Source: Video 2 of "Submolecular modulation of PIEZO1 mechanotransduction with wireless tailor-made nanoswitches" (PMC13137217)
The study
The authors make magnetic, molecularly imprinted polymer nanoparticles ("nanoswitches") designed to bind chosen parts of the mechanosensitive ion channel PIEZO1, and test what pulling on them with magnets does to cells.

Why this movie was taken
It belongs to the live calcium experiments in EA.hy926 human endothelial cells. The cells are loaded with the dye Fluo-4 (shown in cyan, brighter when intracellular calcium rises) and viewed by TIRF microscopy, which favours signal at or near the plasma membrane. The nanoswitches here are most likely LooPINS, which target an extracellular loop in the PIEZO1 blade; the caption does not say, and the Cap-targeting type (CaPINS) is possible. By the methods, a magnetic tip is brought close to the cells, without touching them, about 20 s into a 1 min recording taken every 100 ms; the movie may be cut or resampled. The drawn grey probe icon probably marks the tip. Single panel; 0.27 µm per pixel, field about 140 µm; no printed clock or scale bar.

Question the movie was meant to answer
Does Fluo-4 signal in the cells change when the magnetic tip is applied, and if so, when, where and for how long?

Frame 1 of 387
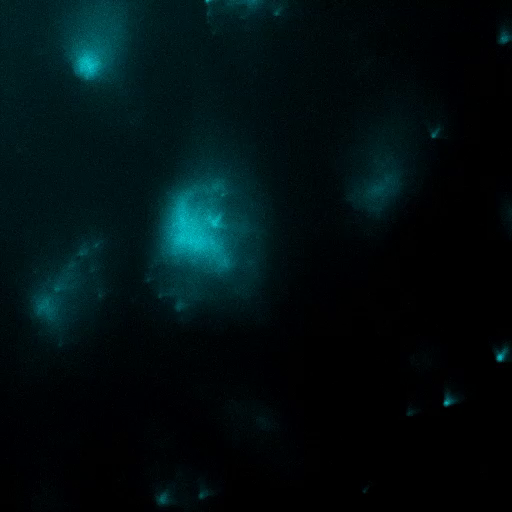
These EA.hy926 endothelial cells keep cytosolic calcium near 100 nM at rest, against millimolar calcium outside, so even brief channel opening is a strong signal. PIEZO1 is a trimer whose curved blades sit in the plasma membrane; in other work, membrane tension flattens the blades and opens a cation pore, letting in calcium that pumps and the ER then clear, sometimes after ER release amplifies it. In vessels this pathway helps endothelium sense blood flow. Here nanoparticles, probably bound to a blade loop, should let a magnetic tip pull on the channel directly, and Fluo-4 would report any calcium that follows.

No probe icon is drawn yet, so this is most likely the unstimulated baseline. The cells already differ: one central cell is brightest, mainly across one side of its footprint, while its neighbours are dimmer and some barely register. Because Fluo-4 is a single-wavelength dye, this may reflect dye loading, or how closely each cell lies against the glass in TIRF, as much as resting calcium. The sharp specks at cell margins and in cell-free areas could be dye-filled vesicles, adhesion remnants or particles; their flared shape is probably optical, so they are not evidence of local calcium entry. Only change from each cell's own baseline will be informative.

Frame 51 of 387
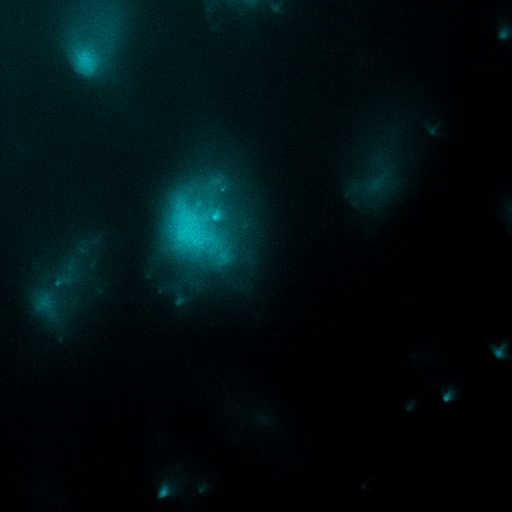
The endothelial cells hold a nearly steady resting calcium level across this interval. Each distinct picture is held for three frames, so this is about 17 pictures: roughly 1.7 s if they are 100 ms apart, or 8 s if the movie was sampled to span the full minute. No cell rises clearly above its own starting Fluo-4 signal: the central cell stays the brightest with the same uneven distribution, its neighbours keep their ranking while dimming by a tenth at most, and no wave crosses any cell. No probe icon has appeared, so this still fits the period before the pull. Near-flat signal here suggests that calcium leaking in is matched by pumps in the plasma membrane and ER, and that any bound nanoparticles are not, by themselves, causing a large calcium change, though small local openings could go unseen.

The specks alter their flare and most shift together by about a micrometre as the cells soften slightly, cell-free specks included. That points to stage and focus drift rather than cell movement or calcium entry, and in TIRF such drift could later mimic a small calcium change.

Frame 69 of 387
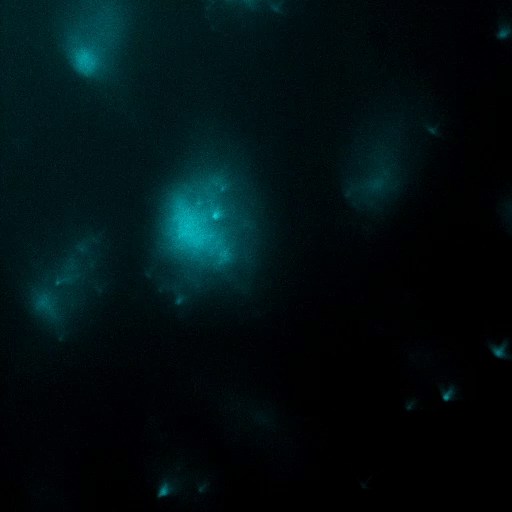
The endothelial cells are still at resting calcium: over about six more distinct pictures (0.6 to 3 s, depending on how the movie was sampled), no cell clearly leaves its own Fluo-4 baseline. The central cell keeps its brighter side, with no patch igniting at its edge and no wave spreading into the dimmer cytoplasm. The slightly softer haze around it and the right-hand neighbour comes with changing flare on the cell-free specks, so continued focus drift explains it better than calcium entry.

With no probe icon drawn, the baseline now covers about 23 pictures (2 to 11 s). In other work, endothelial cells can show spontaneous calcium oscillations, driven by IP3-triggered ER release, often over tens of seconds. None appears here, but the window is too short to exclude slow ones, so a later rise would be more convincing if it began close to the tip's arrival, especially in several cells.

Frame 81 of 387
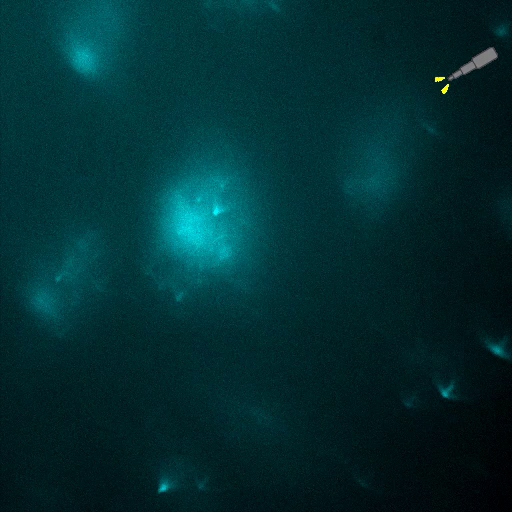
The magnetic tip has probably just reached the endothelial cells, since its icon now appears near the right-hand cell, but none of them yet shows a clear calcium response of its own. Their Fluo-4 signal stays at baseline apart from one weak, single-picture brightening of the whole field three pictures before the icon, when the specks also jump by most of a micrometre and soften. With the icon, the whole field lifts much more strongly, cell-free areas included, and the central cell and its neighbours rise roughly along with it, keeping their internal patterns. Fluo-4 inside these cells is unlikely to brighten empty glass so abruptly, so both flashes are probably stray light or illumination changes as the tip was brought in, and a small calcium rise could be hidden beneath them.

In other work PIEZO1 opens within milliseconds of being stretched, but enough calcium must enter, or be released from the ER, to move the whole cytosol. A real response should therefore outgrow this new background, cell by cell. The icon comes about 27 distinct pictures into the movie: roughly 3 s if they are 100 ms apart, or 12 s if they span the full minute. Neither matches 20 s, so the recording was probably cut or resampled and durations stay uncertain.

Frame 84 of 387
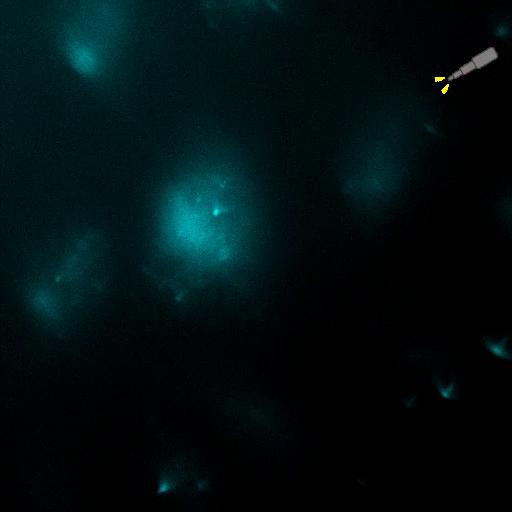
The endothelial cells still show no calcium response that can be separated from the background, although the tip icon remains, so the pull is probably still on. The field-wide lift has gone after a single distinct picture (0.1 to 0.5 s, depending on how the movie was sampled). Cell-free areas went almost black, and the central cell and its neighbours dimmed by a broadly similar step to their earlier baseline while keeping their internal patterns. This supports the earlier reading of a brief light artefact, perhaps as the tip moved in. In other work, pumps in the plasma membrane and ER usually take seconds to clear a whole-cell calcium rise, and clearance could not darken bare glass.

With that veil gone, no cell stands out as newly bright, including the dim right-hand cell nearest the icon. Any PIEZO1 opening so far is therefore probably too sparse or local to move bulk Fluo-4, or the cytosol has not yet had time to fill. A delayed rise remains possible, and would now be easier to see.

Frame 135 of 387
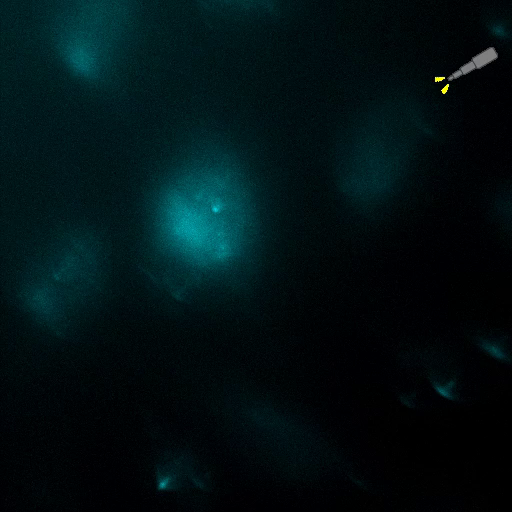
Most of these endothelial cells still show no calcium rise of their own about 17 pictures further into the pull (2 to 8 s, depending on how the movie was sampled), but one may be starting to respond. The barely visible cell in the lower centre stays near baseline until the last picture or two, then shows more Fluo-4 signal along its elongated body. If this is calcium, a lag of seconds after the tip's arrival would suit slow entry through a few PIEZO1 channels, or entry that later triggers ER release, better than immediate mass opening.

Focus is a serious rival explanation. The specks are blurring into arcs, and the central cell's haze spreads into its dimmer side without a clear gain at its bright core, so that change is not good evidence of calcium. Defocus could also bring a raised cell body into view. The dim cell nearest the icon has not clearly brightened, so there is no graded response with distance from the drawn tip. A continued rise in the lower cell alone would favour calcium.

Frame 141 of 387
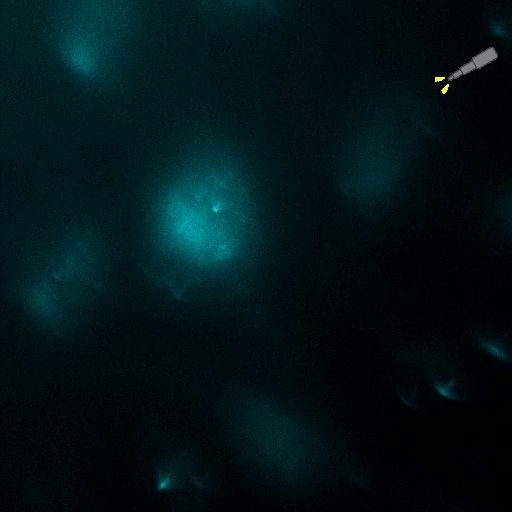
The dim endothelial cell in the lower centre is probably now raising its cytosolic calcium. Its Fluo-4 signal climbs in each of two successive pictures and broadens from a faint, elongated streak into most of the cell body, within 0.2 to 1 s depending on how the movie was sampled. The whole field, dark areas included, also lifts by a few grey levels, which accounts for the slight gains in the central cell and the cell nearest the icon, but the lower-centre cell gains several times more. The specks change shape only slightly. That supports the calcium reading raised last time and weakens, without excluding, focus drift. A partly visible cell at the right edge may also be gaining signal.

A rise over most of a cell body in about a second or less, after a lag from the tip's arrival, could mean that PIEZO1 entry has recruited ER release through IP3 receptors, but this is a guess; a spontaneous transient could look the same. The signal is too diffuse to show where calcium entered. Responding cells need not be those nearest the drawn tip: nanoparticle binding, PIEZO1 abundance and ER filling probably differ between cells.

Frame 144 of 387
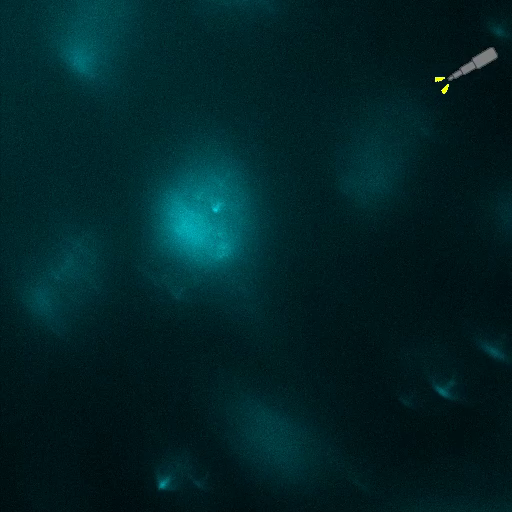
The endothelial cell in the lower centre probably still holds its raised calcium, but this interval does not show it climbing further on its own. Its Fluo-4 signal is higher and more filled in, yet the dark areas around it gain by about as much, and the central cell and its neighbours also lift while largely keeping their internal patterns. A shared step like this between two neighbouring pictures (0.1 to 0.5 s apart, depending on how the movie was sampled) fits stray light or an illumination change better than PIEZO1 opening in every cell at once. The cell nearest the icon gains nothing beyond that veil.

A biological source is still possible. Calcium rising in cells above the focal plane or outside the field could scatter Fluo-4 light into these dark areas. If so, the haze should sharpen into cell outlines or fade over seconds; an artefact would more likely drop abruptly, as before.

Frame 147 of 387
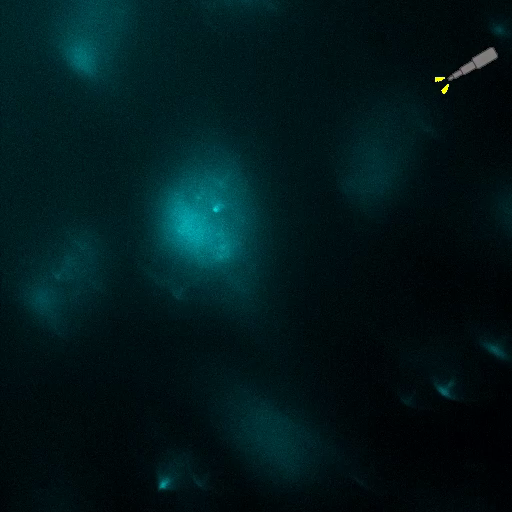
The central endothelial cell is probably beginning to raise its cytosolic calcium along its lower-right edge, which faces the lower-centre cell. As the shared veil lifts, its core dims but this edge loses much less signal than the gap beside it, and it now bulges above its level before the veil. If one cell has passed a signal to the next, ATP or a cell-cell contact could carry it, but this is a guess.

The lower-centre cell probably still holds its raised calcium: most of its elongated body stands out well above the barely visible baseline it started from. The dark areas fall by about half in one picture (0.1 to 0.5 s), the abrupt drop expected of stray light or an illumination change, although some veil remains. Scattered Fluo-4 light from unseen responding cells is now less likely, since calcium clearance usually takes seconds.

Persistence does not by itself show whether PIEZO1 is open. Overexpressed PIEZO1 often inactivates rapidly, whereas native endothelial channels can stay active under sustained force (PMC7539531), and cytosolic calcium outlasts entry until pumps remove it. Continued entry, ER release or slow clearance could each hold the level up. The cell nearest the icon remains dim.

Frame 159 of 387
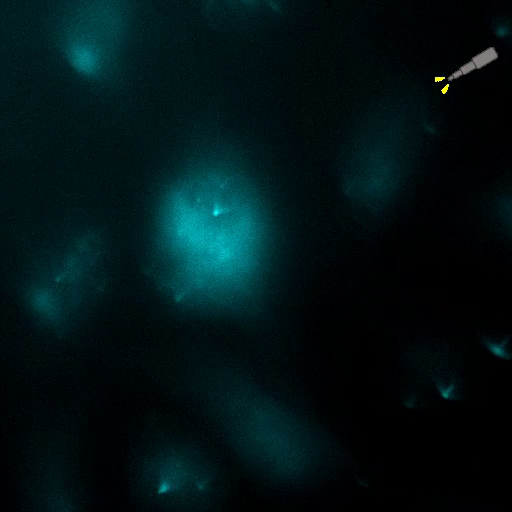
The central endothelial cell is now probably carrying a calcium wave. Fluo-4 rises first along its lower-right edge, then the brightening front advances through the middle toward the upper left over about four pictures (0.4 to 2 s), while the already bright left side is only starting to follow and the top stays flat. The surrounding dark areas darken, so stray light cannot explain this gain, and the specks change too little for focus drift to be an easy explanation.

The front covers roughly 7 µm per picture, about 15 µm/s if the movie spans the full minute or 70 µm/s if pictures are 100 ms apart. A front that keeps moving suits calcium released from the ER through IP3 receptors triggering its neighbours, better than PIEZO1 opening everywhere at once; entry could still have started it at that edge. In other endothelial cells, flow-induced calcium entry begins at sites of focal ATP release and spreads through the cell as a wave (PMC6297820).

The lower-centre cell stays above its baseline, its signal extending toward its upper end. A small cell beside the specks at its lower left brightens clearly, and a faint patch at the field's lower-left edge also gains. Staggered rises fit cells differing in threshold or passing a signal on, although spontaneous activity remains possible. The cell nearest the icon still shows no rise.

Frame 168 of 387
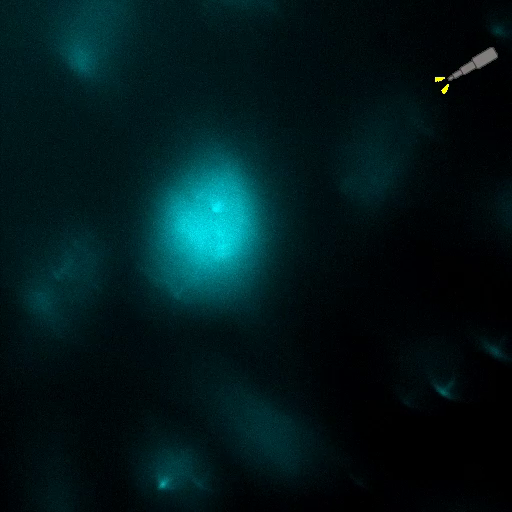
The central endothelial cell's calcium wave is now probably sweeping across the rest of the cell. Over about three pictures (0.3 to 1.4 s), Fluo-4 climbs in the core and the already bright left side, then starts to fill the dim upper part, while the lower-right edge where the rise began has already levelled off. This ordered spread means that each region is recruited in turn, as expected of regenerative ER release through IP3 receptors. PIEZO1 entry may add to the supply, but Fluo-4 cannot separate the two.

Focus is shifting again: specks soften into arcs and the cell's fine texture blurs, so some of the filling-in may be light from its thicker body. Yet the upper-left cell dims slightly, the left neighbour barely changes and the lower-centre cell gains almost nothing, so a uniform brightness change cannot explain the central rise. The cell nearest the icon still shows no increase, leaving the response uneven between cells.

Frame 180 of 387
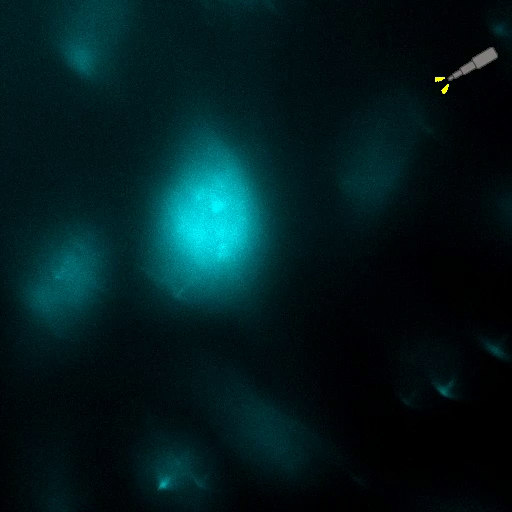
The endothelial cell to the left of the central one is now probably raising its cytosolic calcium as well. Its Fluo-4 signal climbs from the first new picture of the interval, moving from its lower and middle part to its upper end over a few pictures, until most of the body glows within 0.4 to 2 s. The specks and the upper-left cell barely change and the gap beside it gains much less, so neither focus drift nor stray light easily explains this.

The central cell's wave reaches its upper part, which gains most, while its core levels off. Supply may now match pump removal, but the core is near the top of the display range, which could hide a further rise.

The left cell responds about 30 pictures after the icon appears (3 to 14 s), after its neighbour and far from the icon. A slower threshold for PIEZO1-triggered ER release could explain this, as could ATP from the central cell, but both are guesses. The lower-centre cell gains nothing. The cell nearest the icon shows a first faint gain in the last pictures, starting in its lower and middle part, though too small yet to be sure of.

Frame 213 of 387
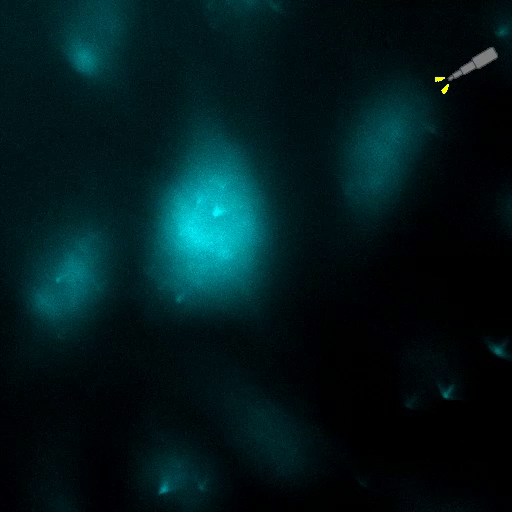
The endothelial cell nearest the tip icon is now probably raising its cytosolic calcium, after staying dim while others responded. Its faint gain turns into a steep Fluo-4 climb from the start of this interval, passing from its middle toward the end nearest the icon, then levels off after about six pictures (0.6 to 3 s). The gap between it and the central cell stays dark and the lower-centre cell dims slightly, so stray light cannot explain the gain.

This cell begins to respond about 32 pictures after the icon appears (3 to 15 s), later than cells farther away, and the end nearest the icon rises last. If the icon marks the real tip position, local force alone does not set the order; cell-to-cell sensitivity or a diffusing signal such as ATP could, but both are guesses.

The central cell dims modestly late in the interval, most in its upper part, perhaps because pumps now remove calcium faster than it arrives. Its specks sharpen as it dims, so refocusing may contribute. The left cell stays raised, so at least three cells now have overlapping rises.

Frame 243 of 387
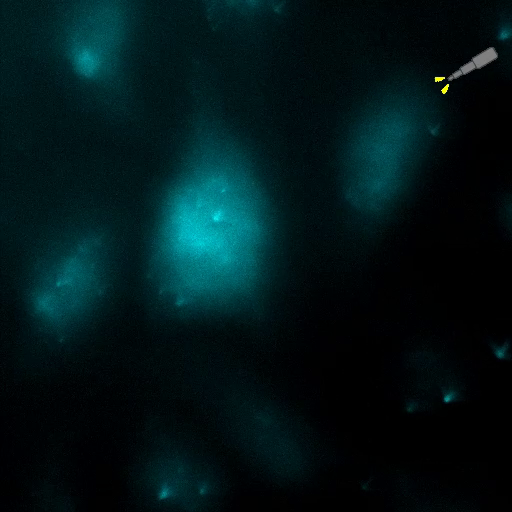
The central endothelial cell is probably now clearing calcium faster than it arrives, although the icon implies that the magnet is still in place. Its Fluo-4 signal declines gradually over about ten pictures (1 to 5 s), most strongly in the core and upper part, so the original uneven pattern begins to return, yet it stays well above baseline. A slow, partial fall suits pumps in the plasma membrane and ER working against a shrinking supply, perhaps because ER release has waned or PIEZO1 entry has fallen; Fluo-4 cannot tell which.

The left cell fades slightly, and the lower-centre cell loses about a quarter of its signal, while the cell nearest the icon holds its later rise. The upper-left cell slowly brightens, which argues against uniform bleaching or falling illumination. Several specks sharpen as the field drifts by about a micrometre, so refocusing may account for some of the lost haze and of the upper-left gain. No further cell clearly joins the response.

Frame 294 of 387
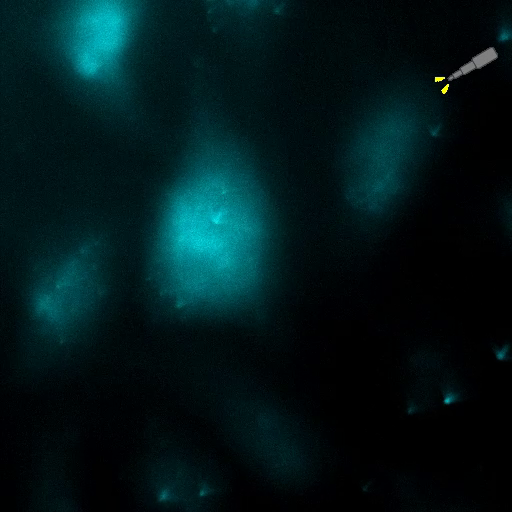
The upper-left endothelial cell is now probably raising its cytosolic calcium, about 58 pictures after the icon appears (6 to 27 s). Its Fluo-4 signal creeps up for about four pictures, then climbs steeply over the next five or six (0.5 to 3 s) and holds high, roughly double its starting level. The brightening starts at the lower end of the visible body and travels to its upper end, again like a wave. The surrounding gaps stay dark and no other cell jumps with it, so stray light or focus cannot easily explain this.

Such a fast, spreading rise after a slow creep suits regenerative ER release through IP3 receptors better than slow PIEZO1 entry alone. The magnet, a signal from neighbours or spontaneous activity could each have triggered it; the movie cannot say which.

The central cell declines further, then turns upward in the second half. The left and lower-centre cells and the faint patch at the lower-left edge bottom out and recover at nearly the same time, within a few pictures. The specks stay sharp, so refocusing is unlikely. Near-synchronous recovery could mean a shared trigger or coupling through ATP or gap junctions, both guesses. The cell nearest the icon fades modestly, suggesting that clearance has begun there too.

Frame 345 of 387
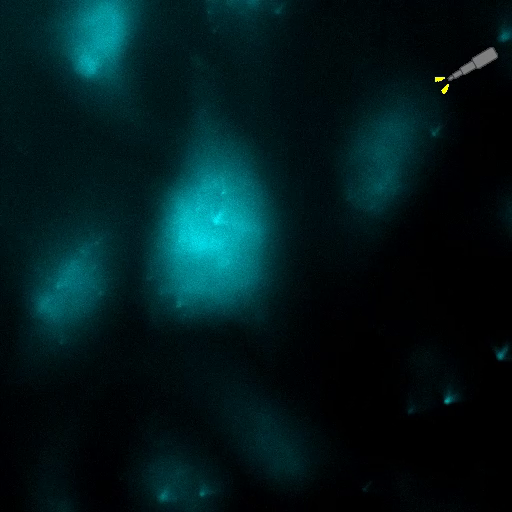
The central endothelial cell is probably in a second, slower calcium rise, while the upper-left cell is already clearing its recent one. The central cell's Fluo-4 signal builds over about ten pictures (1 to 5 s) across most of the cell, reaching nearly its first peak, then levels off and slips slightly. Its specks and those on bare glass keep much the same shape, so renewed calcium supply is likelier than refocusing.

The upper-left cell dims modestly, mostly in the second half, and these opposite trends rule out a shared illumination change as the main cause. The left cell climbs with the central one and slightly passes its own first peak. The lower-centre cell also gains, and the small cell beside the lower specks follows somewhat later, while the cell nearest the icon changes little.

A fall and renewed rise in several cells with the icon still present suggests cycles of ER release, pump removal and refilling, perhaps sustained by PIEZO1 entry. The roughly shared timing hints at coupling between these cells. Both are guesses: spontaneous oscillations could look the same, and no untreated control is shown here.

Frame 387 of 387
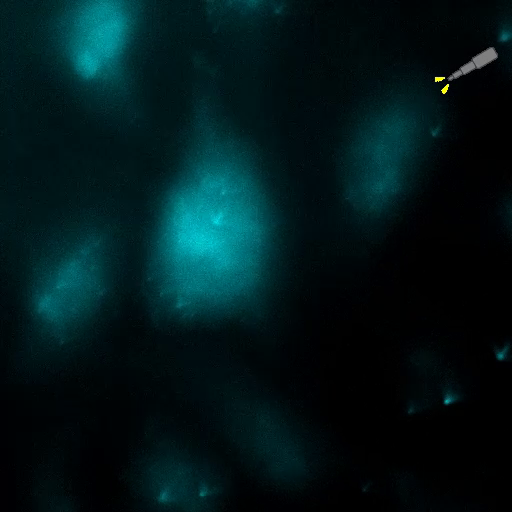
Several endothelial cells are probably clearing calcium slowly as the recording ends, but none has clearly returned to rest. Over about 14 pictures (1.4 to 6.5 s), the central cell's Fluo-4 signal slips gradually from its second rise, mainly in the core, and the left and lower-centre cells fade with it. The upper-left cell dims at first, then turns slightly upward in the last few pictures, perhaps the start of another rise but too small to be sure. The specks keep their shape, so refocusing is unlikely. The cell nearest the icon stays level, so bleaching or falling illumination cannot be the main cause. No new cell joins.

The icon is still present, so the movie cannot show whether calcium falls when the magnet is withdrawn. Overall, several cells rose at staggered times, about 18 to 58 pictures after the icon appeared (2 to 27 s, depending on sampling), and the central cell has stayed raised for about 80 pictures (8 to 37 s). Native endothelial PIEZO1 can stay active under sustained force (PMC7539531), so continued entry, ER release or both could contribute. Without untreated or PIEZO1-blocked cells, the timing supports magnetic activation but does not prove it.

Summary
PIEZO1 is a plasma-membrane channel that admits calcium when force opens it. The ER can amplify that entry, and pumps then remove calcium. The nanoparticles are meant to let a magnet supply the force. Each distinct picture is held for three frames, so the movie holds about 129 pictures: 13 s if they are 100 ms apart, 60 s if they span the full minute. These endothelial cells kept near-steady Fluo-4 signal for 27 pictures, until the tip icon appeared with a brief field-wide light artefact. Calcium then probably rose cell by cell: the lower-centre cell about 18 pictures after the icon, the central cell about 21, its left neighbour about 30, the cell nearest the icon about 32, and the upper-left cell about 58. In four of these cells the rise crossed the body as a wave. The central, left and lower-centre cells partly declined and then rose again at nearly the same time. Several cells remained raised at the end. Waves and cycles suggest ER release, probably with continued entry, which Fluo-4 cannot separate.

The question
Partly answered. Fluo-4 signal does change after the icon appears: at least five cells rise one by one, 2 to 6 s later at 100 ms per picture or 8 to 27 s later if the movie spans the full minute, across most of each visible body. Speck shapes are similar in frames 84 and 213, and in frames 1 and 387, so focus drift explains little of the net gain. Onsets lie near frames 135, 144–147, 168–171, 174–180 and 250–258. Duration has only a lower limit: about 80 pictures (8 to 37 s) in the central cell, with the icon still present. Two companion movies, whose conditions are not known here, pull in different directions: in Video 1 cells stay near baseline until the icon and then rise in turn, but in Video 3 cells are already rising and falling before it. Magnetic pull on PIEZO1 is therefore unproven as the cause, without labelled controls, a visible magnet release or certain timing.

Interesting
First, response order did not follow distance from the drawn tip: the nearest cell rose after three farther ones, and its end nearest the icon rose last. Cells may differ in bound nanoparticles, PIEZO1 or ER filling, or ATP may relay the response. I am fairly sure of the order, but not of the real tip position. Moving the tip, measuring particles per cell and adding apyrase would test this.

Second, the central cell's first rise began at the edge facing the lower-centre cell, which had risen just before, and swept to the opposite side at about 7 µm per picture (15 to 70 µm/s, depending on sampling). I am confident of the wave and unsure of its trigger. Calcium-free medium, IP3-receptor inhibition and labelled particles could show whether entry starts it.

Third, several cells fell and rose again almost together while the icon stayed and the specks stayed sharp. This could be coupled ER release and refilling, or spontaneous oscillation. I am confident of the second rise and unsure of its cause. Longer baselines and blocking gap junctions or ATP would help.

